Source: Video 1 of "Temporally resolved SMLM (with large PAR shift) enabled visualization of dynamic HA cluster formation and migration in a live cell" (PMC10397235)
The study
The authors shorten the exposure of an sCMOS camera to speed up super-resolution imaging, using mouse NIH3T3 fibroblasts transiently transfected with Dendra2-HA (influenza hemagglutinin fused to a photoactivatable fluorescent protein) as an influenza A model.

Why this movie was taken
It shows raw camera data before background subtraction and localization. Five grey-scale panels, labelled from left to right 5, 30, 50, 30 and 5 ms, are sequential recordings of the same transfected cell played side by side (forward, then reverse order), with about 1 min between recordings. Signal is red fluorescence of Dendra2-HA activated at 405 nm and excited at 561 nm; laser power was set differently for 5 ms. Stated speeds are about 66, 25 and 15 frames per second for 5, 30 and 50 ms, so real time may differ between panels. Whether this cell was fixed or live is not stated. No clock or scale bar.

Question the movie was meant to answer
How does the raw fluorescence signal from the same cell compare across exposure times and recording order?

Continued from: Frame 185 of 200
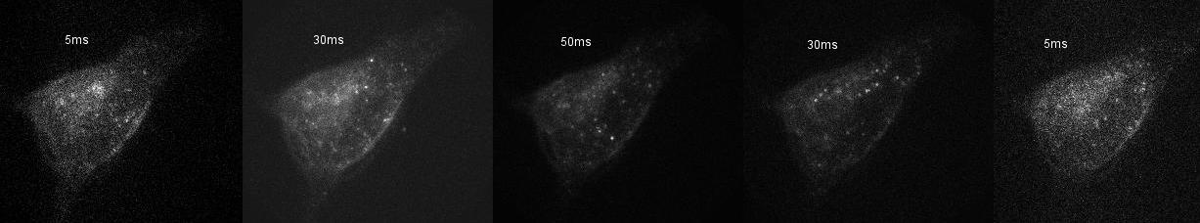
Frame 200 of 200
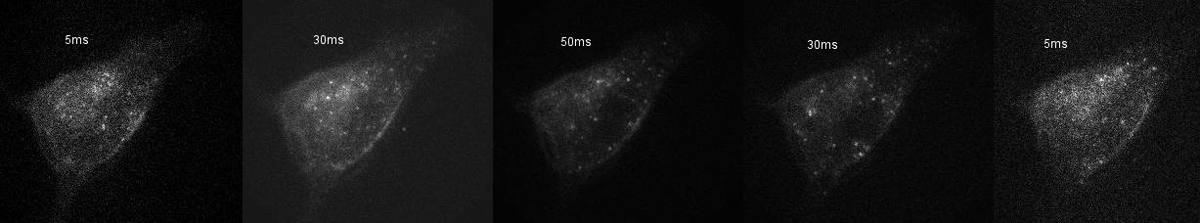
Dendra2-HA is still firing in short local bursts as the movie ends. In the first 5 ms recording the haze patch subsides, and several emitters crowd the lower margin. They narrow to one end of that stretch and are gone about 90 ms after first being seen, while a close pair now shines in the dim nuclear zone. Neighbouring HA molecules switching independently explains this better than HA moving along the membrane. In the final 5 ms recording, the spot over the nuclear zone is still lit at the last frame, after more than 0.4 s in one place.

In the 50 ms recording, the lower-margin site goes dark for two frames and is bright again with two neighbours nearby, then all fade, fitting blinking or a small cluster. In the second 30 ms recording the upper-body row breaks up, a site just inside the margin fires, goes dark and fires again, and a different group lights at the lower corner.

The final 5 ms recording ends with fresh upper-body emitters. Within these few-second excerpts, activation replaces lost emitters without clear depletion, and the HA-bearing outline stays put. Longer exposures show distinct sites more cleanly, but different laser power prevents comparing HA amounts.

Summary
The system is one NIH3T3 fibroblast whose membranes carry Dendra2-HA. Light at 405 nm converts Dendra2 to a red form, which emits under 561 nm light until it blinks off or bleaches. In all five recordings, most emitters are replaced within a few frames, while the HA-bearing outline and perinuclear haze stay in place. At the stated rates, 200 frames cover about 3 s at 5 ms, 8 s at 30 ms and 13 s at 50 ms, if every camera frame is shown.

A few sites stay on far longer: about 0.16 s in the first 5 ms recording (frames 77-87), over 0.4 s in the last (from frame 172), 1.4 s in the first 30 ms recording (frames 99-132) and 0.8 s in the second (frames 122-142). The two 30 ms sites hold a steady level, and abrupt switching ends or bounds their emission, so they are probably single Dendra2 molecules. Others go dark and return within a few frames; in fixed cells, dark Dendra2-actin recovers at about 12 per second (PMC4051587), so such gaps need no second molecule. Margin and haze fire in local bursts, and no emitter could be traced between them. Lulls recover and the number of emitters per frame shows no steady fall. HA shows no visible rearrangement. Immobility for a second favours fixed or tightly confined HA, but the movie cannot prove fixation.

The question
Largely answered for appearance. The same cell outline and HA-rich regions appear at every exposure. At 5 ms, emitters sit in grainy signal: the brightest stand about 10-11 times above noise, against 17-20 times at 30 and 50 ms. Longer exposures can merge neighbouring blinks. Emission persists for a similar number of frames at every exposure, so at the stated rates 5 ms emitters turn over about two to three times faster in real time than at 30 ms; the different laser power could explain this.

For recording order, the repeats keep their emitters but lose haze. Emitters per frame are about 26 and 25 in the two 30 ms recordings, and 21 and 19 at 5 ms. Measured against the brightness of emitters in the same recording, which allows for display scaling, haze falls by roughly 30-40% between the 30 ms recordings and 15-20% between the 5 ms ones. The second cell in the study shows a drop of about a quarter in both its repeats. Bleaching of unresolved red Dendra2 or autofluorescence between recordings is the likely cause. Within an excerpt, haze falls by less than 10%. Localization precision cannot be judged from this movie.

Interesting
1. HA at one margin fires repeatedly in every recording (frames 45, 92, 157). This could be HA enrichment at the cell edge or ordinary membrane seen edge-on. The recurrence is clear, but enrichment is uncertain. Compare with a uniform membrane marker in three dimensions.

2. The haze beside the probable nucleus contains blinking emitters, sometimes in groups (second 30 ms recording, frame 157). HA may be held in ER or Golgi, perhaps through overexpression, or lie in overlapping surface membrane. I am moderately confident that the haze includes Dendra2-HA, but not of its compartment. Co-label ER and Golgi, and stain surface HA without permeabilization.

3. In the first 30 ms recording, a spot just outside the margin is lit in all 200 frames without blinking or fading. It is weaker in the first 5 ms recording and missing from the 50 ms and second 30 ms recordings. It is blurred like the emitters and disappears at a longer exposure, so it is not a hot pixel. It could be a shed vesicle carrying many HA molecules, or bright debris, that detached or bleached between recordings; confidence in HA is low. Image untransfected cells, and label membrane.

